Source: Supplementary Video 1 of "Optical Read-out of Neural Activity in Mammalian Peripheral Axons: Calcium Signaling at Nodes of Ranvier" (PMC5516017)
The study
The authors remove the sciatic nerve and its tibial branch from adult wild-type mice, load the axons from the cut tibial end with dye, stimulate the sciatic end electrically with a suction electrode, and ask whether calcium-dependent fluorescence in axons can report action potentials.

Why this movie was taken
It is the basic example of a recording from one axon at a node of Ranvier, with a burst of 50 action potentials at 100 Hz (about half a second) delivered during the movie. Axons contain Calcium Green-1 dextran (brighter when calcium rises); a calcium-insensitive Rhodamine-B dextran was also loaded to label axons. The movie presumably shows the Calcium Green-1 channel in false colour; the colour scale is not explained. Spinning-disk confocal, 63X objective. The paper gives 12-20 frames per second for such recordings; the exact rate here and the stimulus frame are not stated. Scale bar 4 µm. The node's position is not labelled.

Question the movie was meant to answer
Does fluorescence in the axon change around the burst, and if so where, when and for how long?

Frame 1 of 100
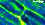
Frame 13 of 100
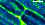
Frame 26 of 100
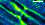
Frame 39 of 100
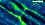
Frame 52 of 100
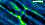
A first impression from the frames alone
Calcium starts at a few-micrometre segment and spreads both ways, while the centre falls before the flanks peak. Seen: frame 20 is at rest. By 23 the link and bead are bright and continuous with the upper stretch. By 26 the signal is bright on both sides, including a far stretch barely visible before. Notes from the full frame series place the start at 22, a lag of two to three frames at about 4 µm, and flank peaks at 27-29 after the centre has begun to fall. Known: spikes cross this distance in microseconds, so the lag is not conduction. Inference: calcium enters at a node and diffuses along the axon. The lag is short for buffered calcium, so mobile dye acting as a calcium shuttle, or some entry in the paranode, may contribute. Dye saturation at the centre could mimic an early plateau.

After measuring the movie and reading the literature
Calcium spreads both ways from the node
In one axon during one burst of nerve impulses, calcium rises first at a short gap in the axon's insulation and then spreads several micrometres both ways, the centre dimming while the sides still brighten, as the paper itself reports and plots.

When a myelinated axon fires, calcium can enter at the node of Ranvier, the short gap between myelin segments. The reader claimed that calcium here starts at such a spot, spreads both ways, and that the centre falls while the sides still rise. In the one axon that responds clearly, during the one burst filmed, all of that is in the pixels. There is no second movie to repeat it in, and the tests that would settle mechanism (nodal stain, raw linear data, faster dye) cannot be run.

Nothing happens at frames 20-21; at frame 22 a patch lights up across the thin link and bead, then lengthens in both directions. Half-rise comes at frame 22.0 at the centre, 23.5 at 2.4 um on one side and 24.65 at 4.8 um on the other. A common waveform scaled to each position's brightness and noise never gave so steep a lag in 5,000 simulations. Between frames 24-25 and 27-28 the centre falls while the flanks rise, on both sides separately, and with every clipping pixel removed. That answers the saturation worry: a fixed compressive scale cannot reverse the order of two frames. The flanks peak at 26-28, slightly earlier than the reader wrote. The tissue does not drift. One neighbour shows no step and the other a small one, 8% of the response, which I did not explain.

The simplest inference is entry at a node followed by diffusion. A one-dimensional model prefers a source about 2 um wide or narrower over broad entry. Its diffusion coefficient, roughly 20-90 um2/s, is loose: the colour scale is nonlinear, the frame rate unknown within 12-20 Hz, and the fitted source duration implies 9-12 Hz. A dye shuttle or some paranodal entry is neither excluded nor needed.

The source paper already says this. The signal originates at the node centre and propagates both ways, with latency growing with distance, at 33.5 um/s over five axons for this same burst; I find 19-35 um/s depending on frame rate. Fig 1a marks what looks like this very link as the node. Fig 1d shows the node falling while positions beyond the nearest one still rise or hold. Removing external calcium nearly abolishes nodal signals, and blocking ER uptake or mitochondrial exchange does not significantly reduce them, favouring entry over release. Cortical work discusses diffusion and non-nodal channels as reasons for broad nodal calcium.

Verdict: real, correctly read as nodal entry with spread, and already reported. Nothing of substance is left as new.

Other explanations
(1) Saturation at the centre mimicking an early plateau: green clips in 9% of pixels in the response box, but with every clipping pixel removed the centre still falls (-11.8, sd 2.7) while flanks rise (+16.6, sd 1.7), and a fixed monotone compression cannot reverse frame order. Dye saturation is likewise monotone; the paper argues for the linear range. About 2% as the cause, though compression probably distorts rise and decay shapes. (2) Simultaneous rise with dim flanks crossing threshold late: 0 of 5,000 simulations. About 1%. (3) Floor clipping at dark flanks: the upper stretch is brighter at rest (114-124) than the centre (85) yet lags. About 1%. (4) Focus or motion: drift <=0.05 px; neighbours step -0.1 and +4.0 against 52.8. About 1%. (5) Extra entry in paranode or juxtaparanode: unresolved within about 2 um; not needed by the fit. About 20% as a contributor. (6) Regenerative release wave: amplitude decays with distance, and ER and mitochondrial exchanger blockers did not significantly reduce the nodal signal; but those tests measured nodal amplitude, not spread. About 3%. (7) Video compression: cannot readily give an ordered lag of several frames on both sides; raw frames are not available to test it.

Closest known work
Nearest: PMC5516017 (the source, opened): same phenomenon, preparation and burst, with velocity and length constant; my 19-35 um/s overlaps its 33.5 um/s only if the rate is near 20 Hz. Left as new: nothing of substance, only numbers for this movie on both sides of the node. PMC12440785 (opened, passages): cortical layer-5 nodes, single spikes, milliseconds; calcium rise centred on nodes, broader than sodium, attributed possibly to lateral diffusion, indicator sensitivity or non-nodal channels; clearance mainly by pumps. It cites Zhang 2006, Grundemann & Clark 2015 and Zhang & David 2016, which I did not open. PMC4889576 (opened, passages): evoked calcium transients in mouse sciatic axonal shafts via N- and L-type channels; the passages read give no onset-versus-distance measure from one node.

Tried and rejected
Simultaneous-waveform null: a first version including the noisy 13.8-um bin was looser (null max 0.67, observed 0.56), so I dropped the weakest bins (beyond 12 um) and repeated it (0 of 5,000); this choice was made after seeing the first result. RGB sum not used because the colour table is non-monotone in it. Wide-source fits worse. Green alone gives a weaker centre fall in the kymograph (-15, sd 10) but clear with more pixels (-15.4, null sd 4.4). Frame rate could not be fixed from Fig 1a's trace. Searches did not return Zhang & David 2016.

